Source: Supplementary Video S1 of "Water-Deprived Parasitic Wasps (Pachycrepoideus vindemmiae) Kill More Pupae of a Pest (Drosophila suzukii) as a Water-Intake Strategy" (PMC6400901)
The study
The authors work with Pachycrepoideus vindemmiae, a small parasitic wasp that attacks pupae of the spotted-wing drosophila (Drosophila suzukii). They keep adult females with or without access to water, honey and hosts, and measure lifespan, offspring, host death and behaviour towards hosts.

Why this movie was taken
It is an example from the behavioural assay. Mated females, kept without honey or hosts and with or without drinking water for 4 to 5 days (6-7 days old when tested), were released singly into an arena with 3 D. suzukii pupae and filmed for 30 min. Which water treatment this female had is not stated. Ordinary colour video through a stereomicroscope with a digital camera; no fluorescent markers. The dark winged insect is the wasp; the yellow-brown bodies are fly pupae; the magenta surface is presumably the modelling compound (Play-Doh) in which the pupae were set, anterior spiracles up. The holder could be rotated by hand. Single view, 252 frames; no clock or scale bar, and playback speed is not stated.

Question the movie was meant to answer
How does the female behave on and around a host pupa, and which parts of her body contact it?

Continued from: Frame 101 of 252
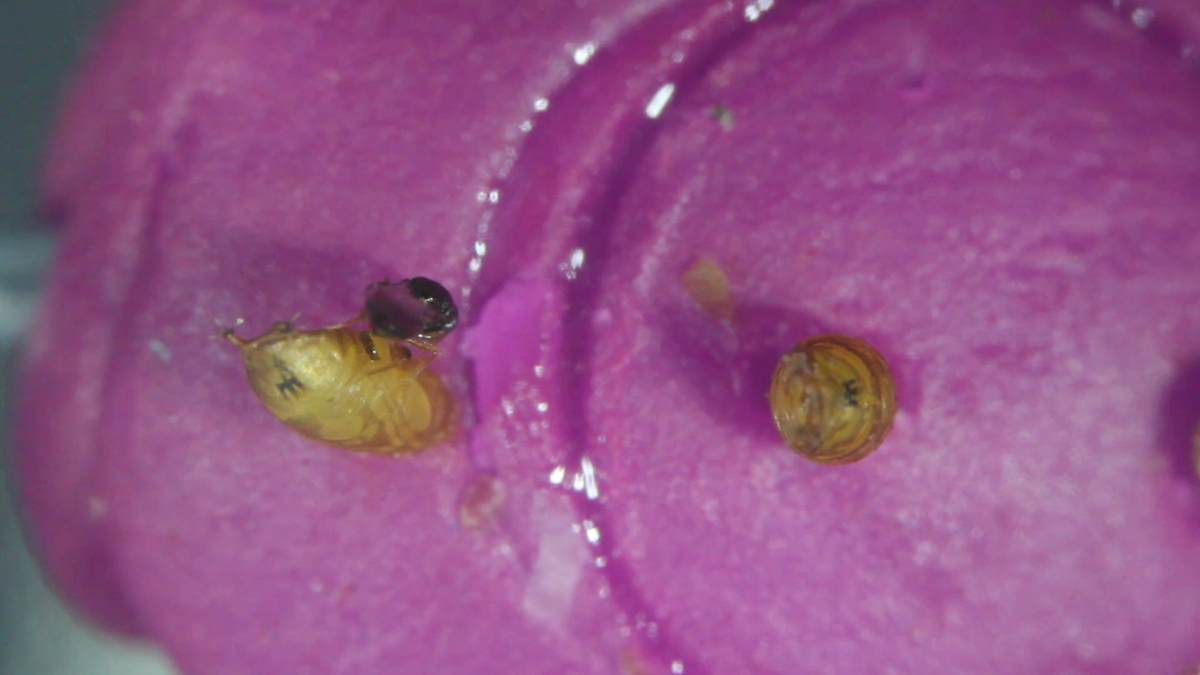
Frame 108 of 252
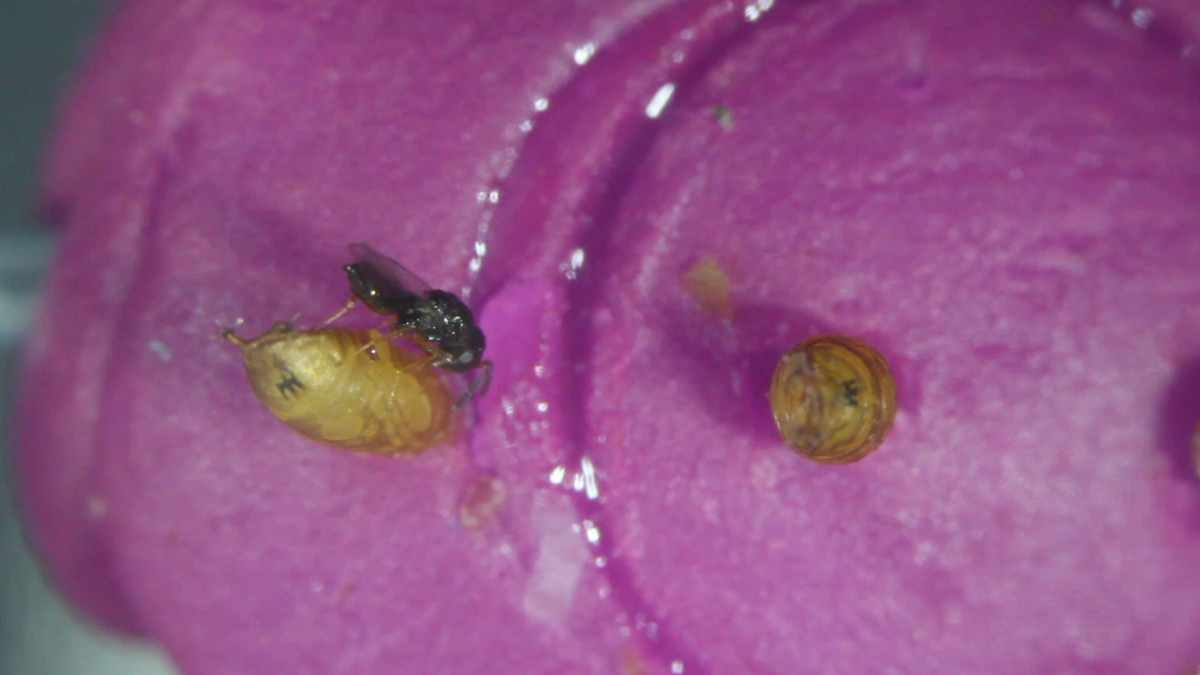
The female does not use her turn to bring her mouth to the suspected wound; she swings back to face the host's rear margin and resumes searching with her antennae. She stays bunched above the wound until about frame 105, repositioning her legs over the rear flank, then unwinds quickly. By frame 108 her head points down past the rear end, with her antennae curled beside it and her abdomen raised and free. This is close to her frame 92 posture, so the turn I read as possible preparation for feeding or a new drilling angle led to neither and looks more like another loop of local search. Her head was hidden for part of it, so a brief touch on the far side cannot be excluded.

The second dark patch disappears as her leg moves off. The drop still glistens, and its flattened dome looks much as it did before her body covered it, so there is no clear sign that she drank during the turn. Repeatedly returning to the rear probably means she is still assessing this host, though she could be about to step off.

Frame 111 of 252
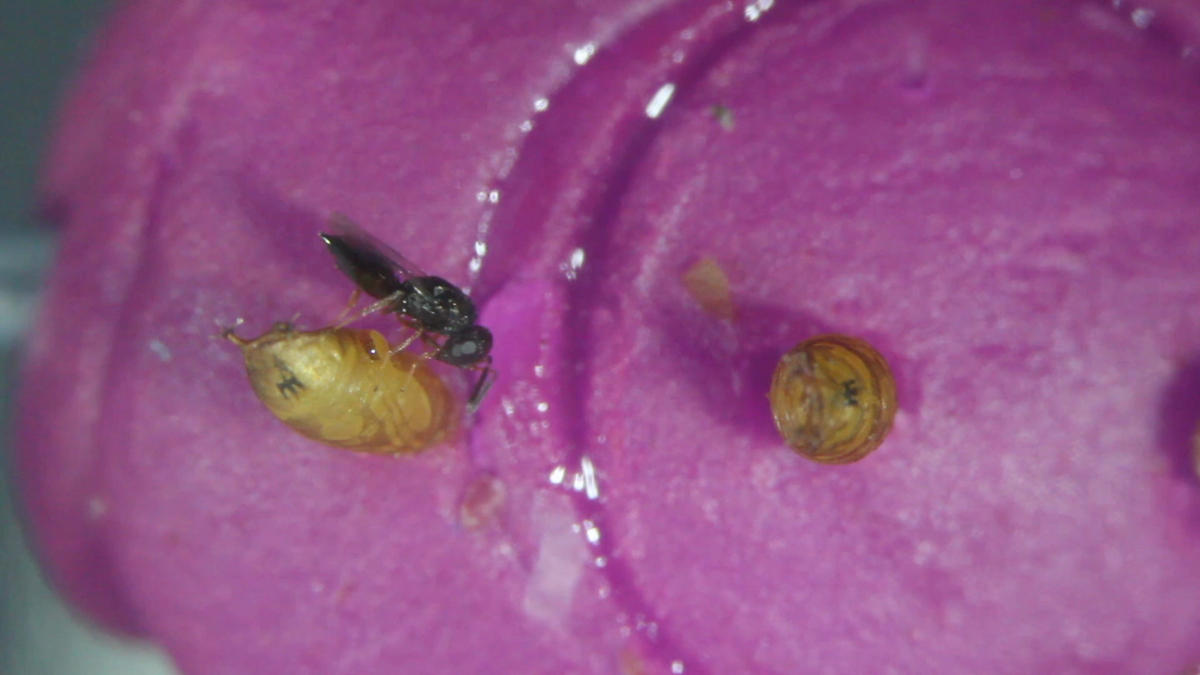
The female finishes straightening out of her turn and keeps sampling the host's rear margin with her antennae, without stepping off. Her abdomen swings up and back toward the anterior end as she rises on extended legs, while her head stays almost in place beside the rear wall. Her antennae alternate quickly, reaching down past the margin at frame 109, bending back toward the puparium at frame 110 and pointing down again by frame 111. This fits antennal drumming, which in parasitoids gathers touch and chemical cues, although contact with the wall is not resolved. Her raised abdominal tip makes drilling unlikely now, and her mouth remains rearward of the suspected wound.

With her legs clearer, the fluid over the wound shows as an upright amber lobe beside a dark, glinting spot. Both stay fixed as she moves, and both were parts of the single drop she left at withdrawal, so they are probably one wet body seen partly by transmitted light and partly by reflection. The puncture itself is still not resolved beneath it.

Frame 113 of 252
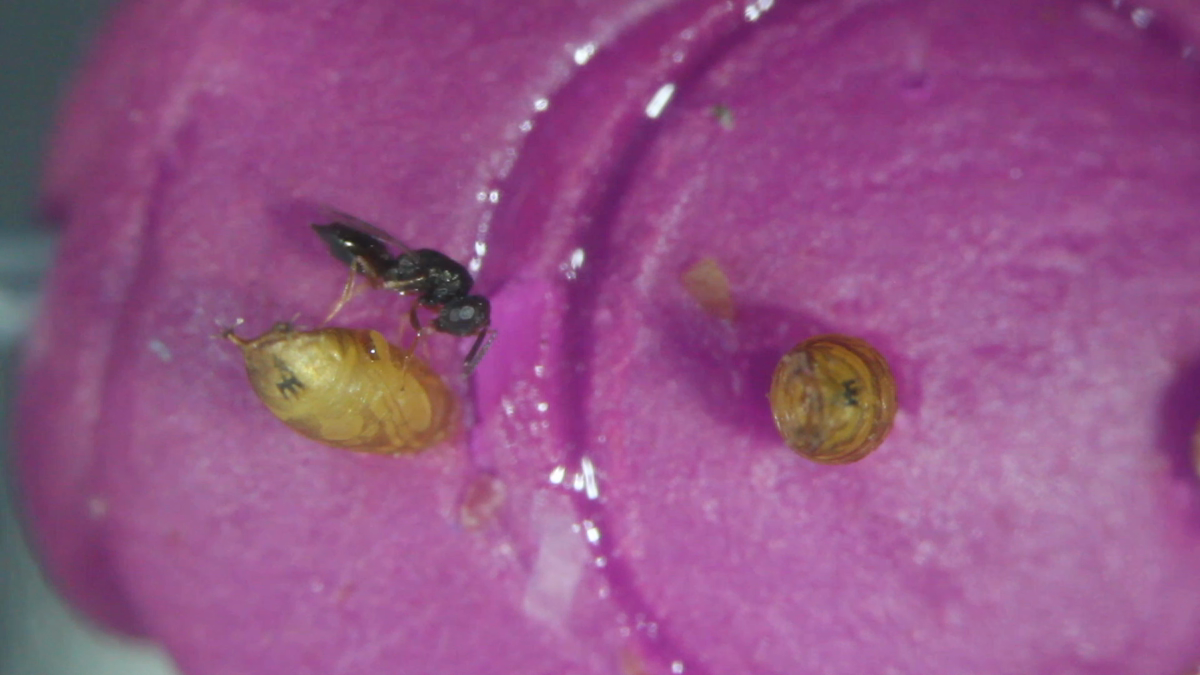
The female breaks off close antennal sampling and stands up tall over the host, so she seems to be changing stance before her next act. Her head and thorax lift and her body levels, raising the still-parallel antennae from the host's rear margin. A hind leg stays braced near the anterior end and a foreleg still reaches the wall farther back, while by frame 113 a middle leg appears folded up beneath her. Her weight is therefore carried by widely spread legs, which lets her raise her body without leaving the puparium.

This pause weakens continuous drumming as a description. She could be about to turn, step off or drill elsewhere, but her abdominal tip is free and her mouth is now farther from the wound, so neither drilling nor feeding is under way. With her legs clear, the amber lobe and dark glinting spot remain unchanged beneath her, giving no sign that fluid has been drunk or is still flowing strongly.

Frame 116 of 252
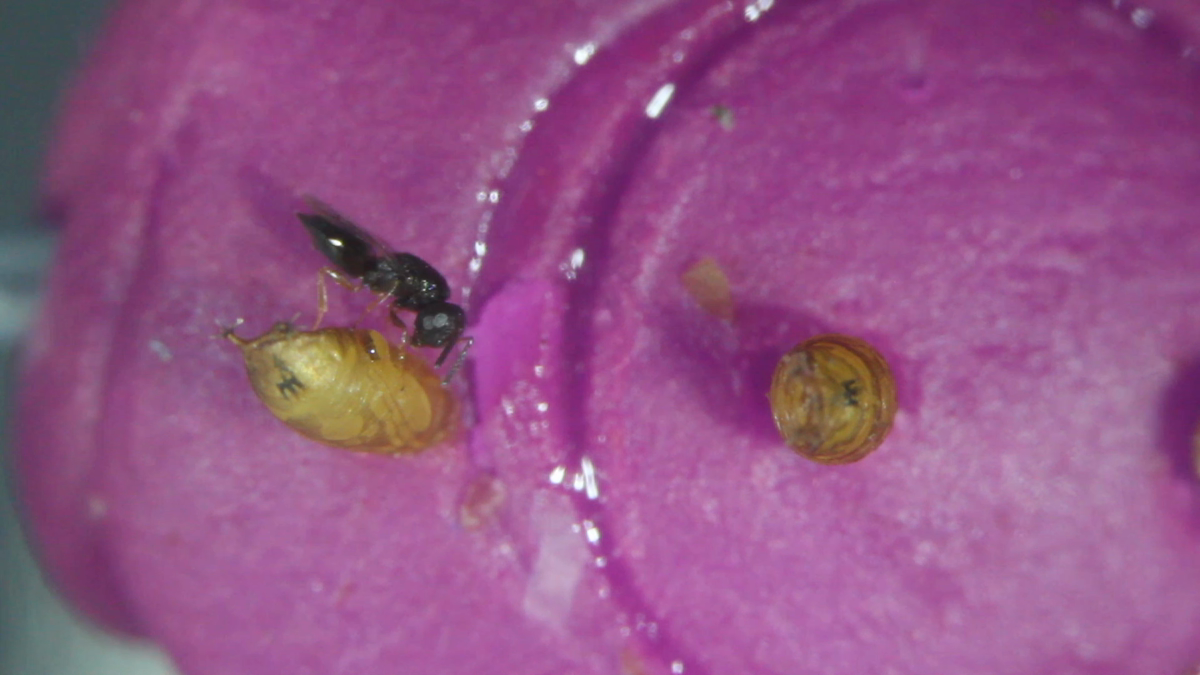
The female ends her tall stance by stepping backward, bringing her head and antennae down toward the wound side of the host's rear flank. The middle leg that was folded beneath her at frame 113 is planted on the puparium by frame 114, so it was probably a leg in mid-stride, and what I called a pause was part of this reversal. Her hind leg reaches toward the anterior end at frame 114, then her body draws back over it. By frame 116 her head is lower and her abdomen tilts higher, which rules out drilling at this moment.

Her antennae bend back toward the puparium at frame 114 and then point down beside it, which fits renewed sampling. The backing again shortens the distance from mouth to wound, so feeding regains some support, but earlier retreats like this ended in more searching. Her head stays rearward of the wound, and the amber lobe and dark glinting spot are unchanged, so no drinking is seen.

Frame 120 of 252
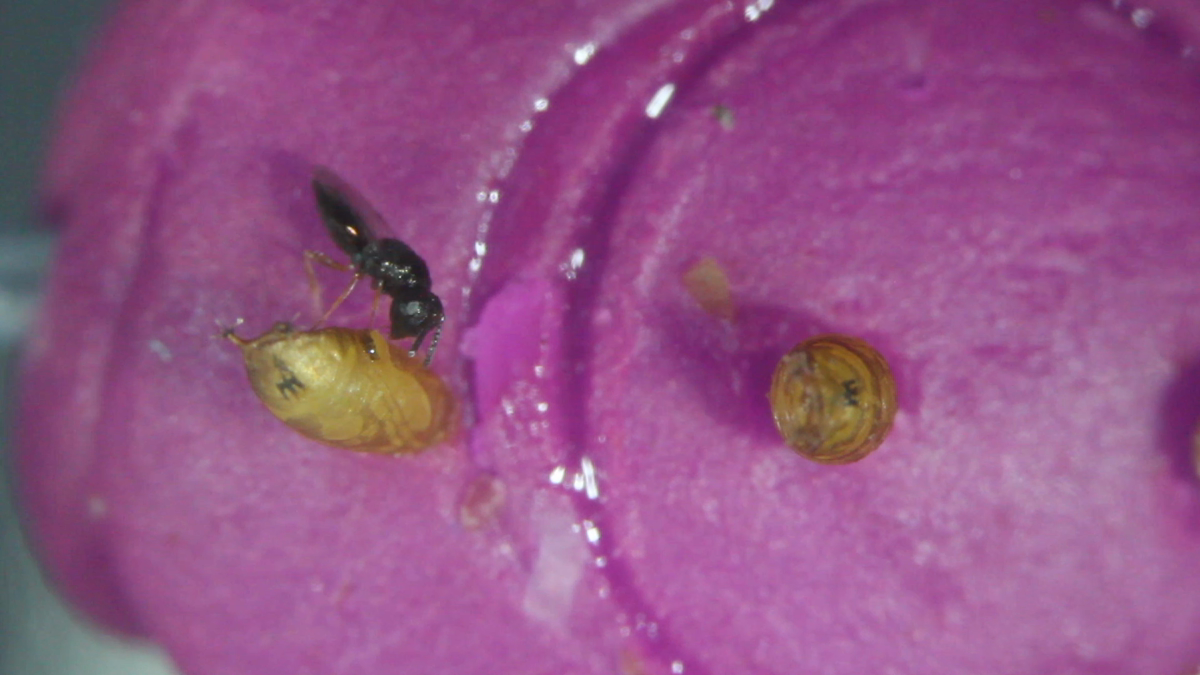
The female backs up over the host in steps and brings her mouthparts right behind the suspected wound, the closest her head has visibly come since she released it. Her foreleg, which reached the wall rearward of the amber lobe at frame 116, shifts to the lobe's anterior side. A middle foot then steps toward the host's anterior end, and by frame 120 a hind leg appears to be lifting for the next step. Her abdomen swings up steeply as her head drops, so she is tipping mouth-down with no ovipositor contact.

Her antennae, folded together beneath her face, keep flexing beside the wall just behind the lobe, which fits following touch or chemical cues from the wound. This strengthens the case for feeding over further search of the rear margin, because foreleg, antennae and mouth now converge on one place. Contact between mouth and lobe is not resolved, though, and the glinting spot is unchanged, so drinking remains unproven.

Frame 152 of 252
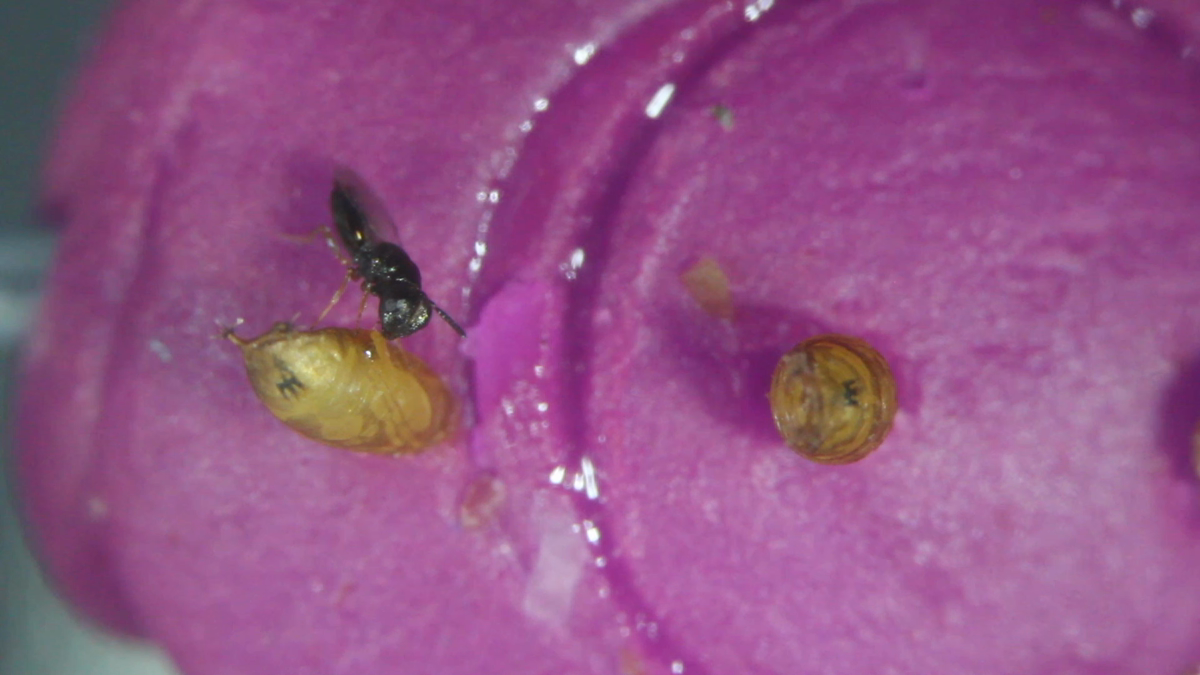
The female stops searching and puts her mouth to the drop over the suspected wound, so host feeding is now the best reading. Her head comes down beside the amber lobe by frame 122. At frames 123 to 124 the drop's glint suddenly stretches, shifts and more than doubles in area, and an amber bridge joins the lobe to her face. A liquid surface would deform like this when her mouthparts touch and wet it. Earlier approaches ended in quick reversals; this one lasts, with head, body and raised abdomen almost still from about frame 131 to 152.

Her antennae leave the host by about frame 126 and swing freely past its rear, with one wide sweep between about frames 138 and 142, then settle. She has switched from sampling to holding her mouth in place, with one visible hind leg lifted off the host. Drinking would turn the puncture into a source of nutrients and perhaps water; in this species females feed on haemolymph after withdrawing the ovipositor (PMC6650059). The movie cannot show whether thirst, hunger or egg maturation drives it. Her head hides the mouthparts, so swallowing is inferred.

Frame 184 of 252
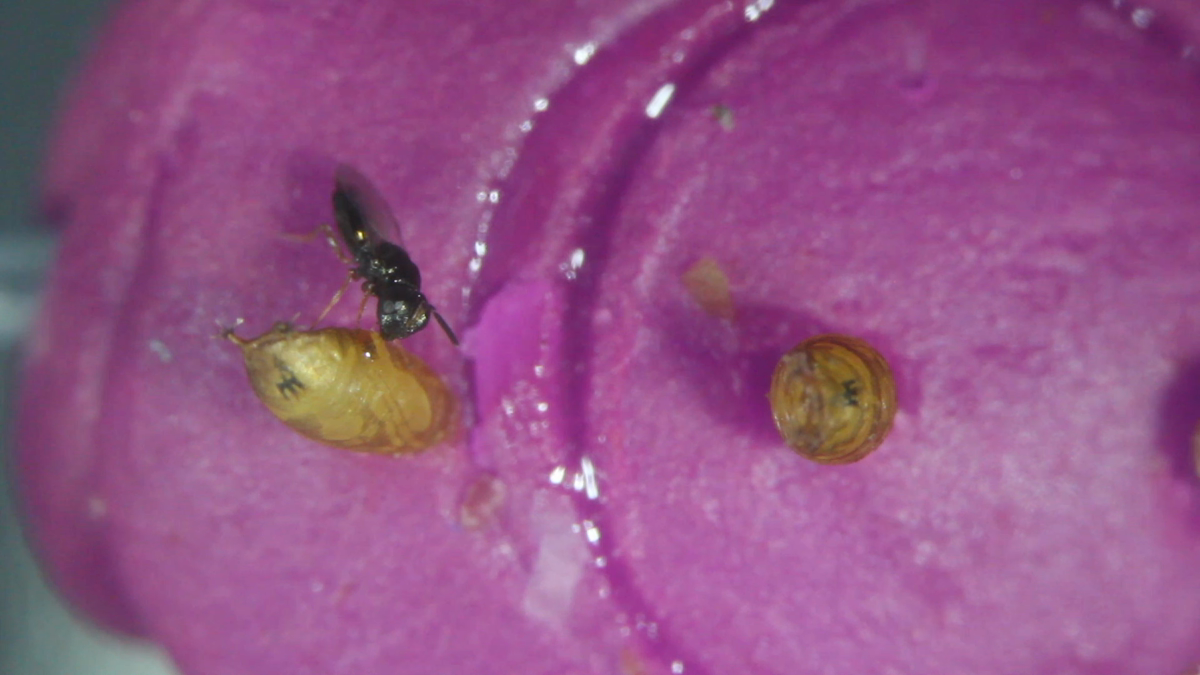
The female keeps her mouth at the suspected wound throughout, so sustained host feeding remains the best reading and a brief taste becomes less likely. Her head stays lowered against the puparium beside the amber lobe, the visible feet on the host hold the same positions, and her raised abdomen touches nothing. Her antennae, still held off the wall and past the host's rear, dip a little around frame 173, rise again, and dip once more by frame 184, with a slight change in the tilt of her head. She therefore has not resumed antennal search.

Such stillness is expected of a wasp sucking fluid, since the pump that draws it in lies inside the head and need not move the body. The glint on the drop beside her face slowly shrinks, losing roughly a quarter of its area by frame 184, which fits a wet surface drawing down while she holds still. Drying or her slight head tilt could also change the glint, so it does not measure intake, and swallowing is still inferred. The pupa shows no visible collapse.

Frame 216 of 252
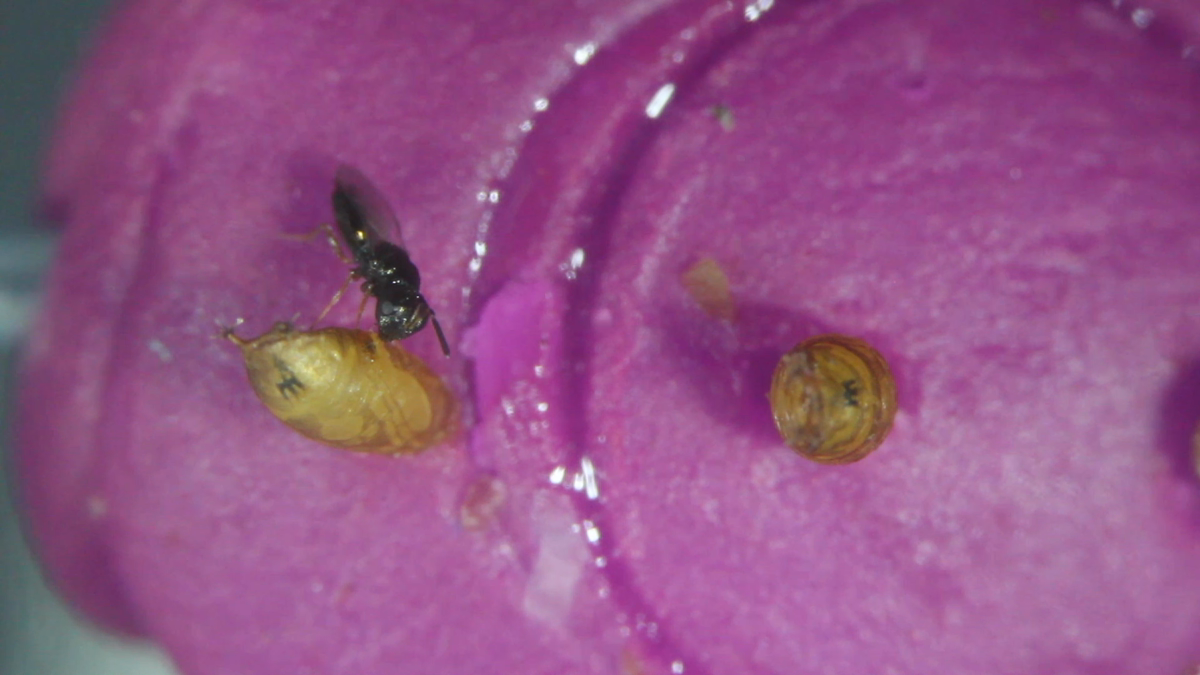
The female keeps her feeding posture while the wet surface beside her mouth disappears, a visible change at the host that fits drinking. The glint beside her lowered head is still bright at frame 189, shrinks quickly after about frame 192 and is gone by frame 200, leaving a matte, grainy dark mark. Her feet, head and raised abdomen barely move, and glints on her body, the modelling compound and another point of the wall persist, so a change in lighting is unlikely. The domed film has probably flattened or been lost, leaving the puncture or a stained patch of wall.

If that film connects with the fluid at her mouth, suction could draw it down without her head moving to it. Evaporation, or fluid sinking back inside, could do the same, so swallowing remains inferred. The amber lobe next to her face is narrower too, but her head now hides part of it. Her antennae drop slowly to a steeper angle by frame 216, without renewed drumming, and the pupa does not visibly collapse.

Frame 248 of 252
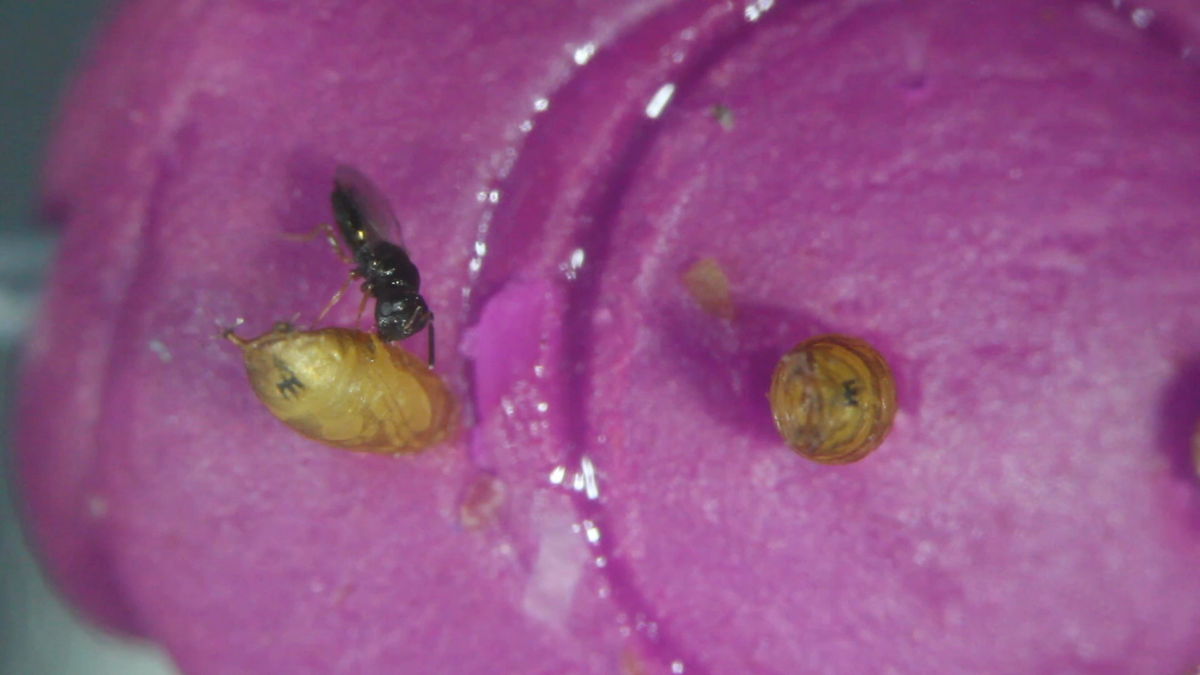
The female keeps her mouth at the suspected wound to nearly the end of the movie, so a long host-feeding bout remains the best reading. The visible feet on the host stay planted, her head holds against the wall with only a slight tilt, and her raised abdomen touches nothing, so she has neither resumed drilling nor started to leave. Her antennae sink slowly until they hang almost straight down past the host's rear by frame 248. Without drumming, this is probably a postural drift that goes with the head tilt.

The lost wet film does not return. The mark beside her mouth stays matte and pales only slightly, while the tiny glint below it is a separate point of the wall that was there before. No fresh drop therefore gathers at the surface: any new fluid is either not seeping here or is being removed as it comes. Her abdomen does not visibly widen, although swelling during host feeding has been filmed in this species (PMC6650059), so any intake over this stretch is too small or too poorly angled to show. The pupa shows no visible collapse.

